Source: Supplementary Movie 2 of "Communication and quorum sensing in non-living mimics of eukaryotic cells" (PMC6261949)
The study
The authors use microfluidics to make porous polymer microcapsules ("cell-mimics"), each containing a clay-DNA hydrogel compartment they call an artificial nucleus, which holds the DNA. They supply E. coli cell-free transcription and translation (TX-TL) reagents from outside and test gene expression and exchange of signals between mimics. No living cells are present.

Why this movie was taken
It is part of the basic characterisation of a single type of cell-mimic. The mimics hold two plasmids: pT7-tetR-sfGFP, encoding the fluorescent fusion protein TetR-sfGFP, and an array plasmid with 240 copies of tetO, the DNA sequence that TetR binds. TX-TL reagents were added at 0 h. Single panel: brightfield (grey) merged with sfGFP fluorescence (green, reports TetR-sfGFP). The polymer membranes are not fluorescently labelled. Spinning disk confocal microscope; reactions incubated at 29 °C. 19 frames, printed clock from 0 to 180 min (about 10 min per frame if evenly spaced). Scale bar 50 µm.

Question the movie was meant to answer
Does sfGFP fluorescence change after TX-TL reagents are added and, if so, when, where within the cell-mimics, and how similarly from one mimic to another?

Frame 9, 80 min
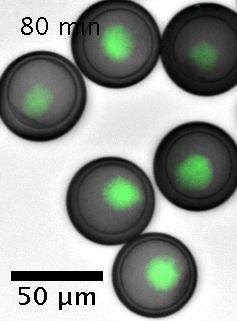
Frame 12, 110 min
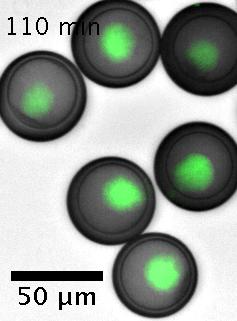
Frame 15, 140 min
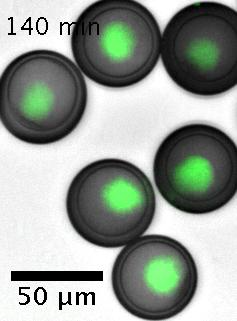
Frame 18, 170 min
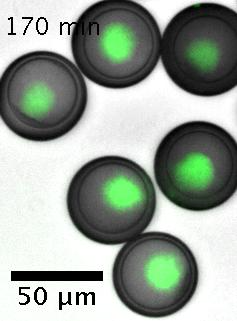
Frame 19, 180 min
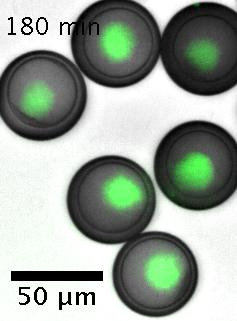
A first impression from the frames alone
Signal outside the nuclei keeps rising as measurable nuclei level off: possible overflow instead of a spent reaction. Seen: the left and upper-right nuclei approach a plateau while faint shell glow strengthens and a bath haze emerges from about 150 min. Inference: the plateau may partly mean that accessible binding sites are full, with continuing synthesis overflowing into shells and bath. The notes favour reaction run-down, but a nuclear plateau alone cannot distinguish the two. The comparison is weak because the brightest nuclei are display-saturated and could still be rising, sending more scattered light outward. The haze is near the display floor.

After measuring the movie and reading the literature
Late green glow does not show overflow
In these artificial cells a faint green glow outside some nuclei appears late in the movie, but the display hides weak signal, and the nuclei level off on about the same schedule as a cell-free reaction with no binding sites, so overflow from full sites is neither needed nor ruled out.

The tests that would decide this could not be run: raw bath and nuclear fluorescence, fresh reagents at 170 min, or a changed dose of binding sites. The movie shows a sequence; it does not show its cause.

What is seen. Only 2 of 6 nuclei are fully unsaturated, and in both the rise per frame more than halves after frame 15. Strong glow is confined to the facing shells of 2 of 6 mimics, in 1 of 6 neighbour pairs; it rises from frame 10 and is nearly flat from frame 17. A bath haze appears at about 140-150 min, strongest at lower left, weak elsewhere and absent at upper left and right; in unclipped pixels it still rises at 180 min. So "outside keeps rising" holds for part of the bath but not for the shells at the end.

What limits it. The merge has a floor: all 6 nuclei read zero at 10-20 min, although the authors' 100 traces rise from the start. Dim signal therefore appears late whatever its true start. At the other end, 3 of 6 nuclei are heavily clipped. Movie 3, the one other movie opened, shows late glow in 2 of 2 gaps and late bath signal, again beside clipped nuclei.

What counted against me. I first read the shell glow as light spread from bright nuclei. The clipped top nucleus shows no such spread, some of six lines across the bright gap rise slightly near the shells, and shells lag the unsaturated nuclei. Yet PEG-treated shells are dark at 3 h, and mimics without tetO look darker than the bath. Spread light and shell-held protein remain open.

The plateau. Bulk reactions making TetR-sfGFP, with no array listed, stand at about 67, 92 and 97% of final at 60, 120 and 150 min; the nuclear mean stands at about 69, 94 and 98%. These are readings by eye, from a different promoter and DNA dose, and another batch plateaus earlier. They make full sites unnecessary, not impossible. The authors say expression ended after 3 h, and batch run-down is established. I put run-down as the main cause at about 70%, and saturation at about 15%; a rough site count does not guarantee spare capacity.

The nearest paper is the source itself, which reports the plateau, the end of expression and free protein without tetO, but never plots bath against nuclei. What remains new is a faint, unquantified glow of open cause, so interest is low.

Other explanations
1. Site saturation with overflow as main cause of the plateau, about 15%. For: bath rises after nuclei slow; shells lag; a rough count from 20 nM array x 240 sites diluted into 5 ul may give fewer sites than a 2.3 uM yield, though density here is unknown. Against: plateau timing close to bulk synthesis; both facing shells flat from f17. Not tested: array dose. Similar curve shapes in bright and dim nuclei do not exclude it, because neighbours share protein (Supp. Fig. 11).
2. Bound/free equilibrium without saturation: likely source of bath haze, compatible with run-down. For: the PEG-treated GFP panel at 3 h shows bath slightly brighter than shells.
3. Source of shell glow: spread light versus protein held in shells, unresolved, roughly 55:45. For light: 2 of 6 mimics only, on facing sides, in the closest pair (79 px). Against light: no spread at the top nucleus, small secondary rises near shells. For protein: unPEGylated shells bind strongly. Against protein: PEG-treated shells dark at 3 h, mimics without tetO darker than bath, glow not around whole shells.
4. Brightfield drift or compression alone, about 5%: brightfield rises (mid luminance 234 to 241), but the haze is a colour difference.

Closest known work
Nearest: PMC6261949 (source, opened). Same: plateau, end of expression at 3 h, protein exchange, free protein in solution without tetO. Different: bath and nuclei are not plotted together. PMC6700315 (opened, passages): batch E. coli TX-TL reaches a plateau through depletion of building blocks and changed conditions, typically after 6 h, in another extract without capture. PMC6281764 (opened, passages): review, production limited by resource depletion; passages read concern no capture compartments. PMC7039859 (title and opening only): DNA hybrid hydrogel for cell-free synthesis. Searches on capture and overflow returned nothing closer. Left as new: only an unquantified late haze and facing-side glow whose cause is open.

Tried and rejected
My first draft called the shell glow mostly spread light, on one line profile 'with no separate shell peak'. Six lines and six nuclei do not bear that out, so the claim is withdrawn to unresolved. Level correlations of shell and nucleus (0.98-0.99) reflect shared rise; changes correlate at 0.23-0.69. Mass balance from display sums: rejected because of floor and clipping. Dim-versus-bright curve shape as a saturation test: rejected because protein is shared. Bright bath pixels appear to level off (3.46, 3.90, 3.99), but unclipped ones do not (2.5, 3.7, 4.9). Duplicate frames: none. Nuclei at different densities in Supp. Fig. 13 cannot separate site number from DNA dose, both fixed per mimic.

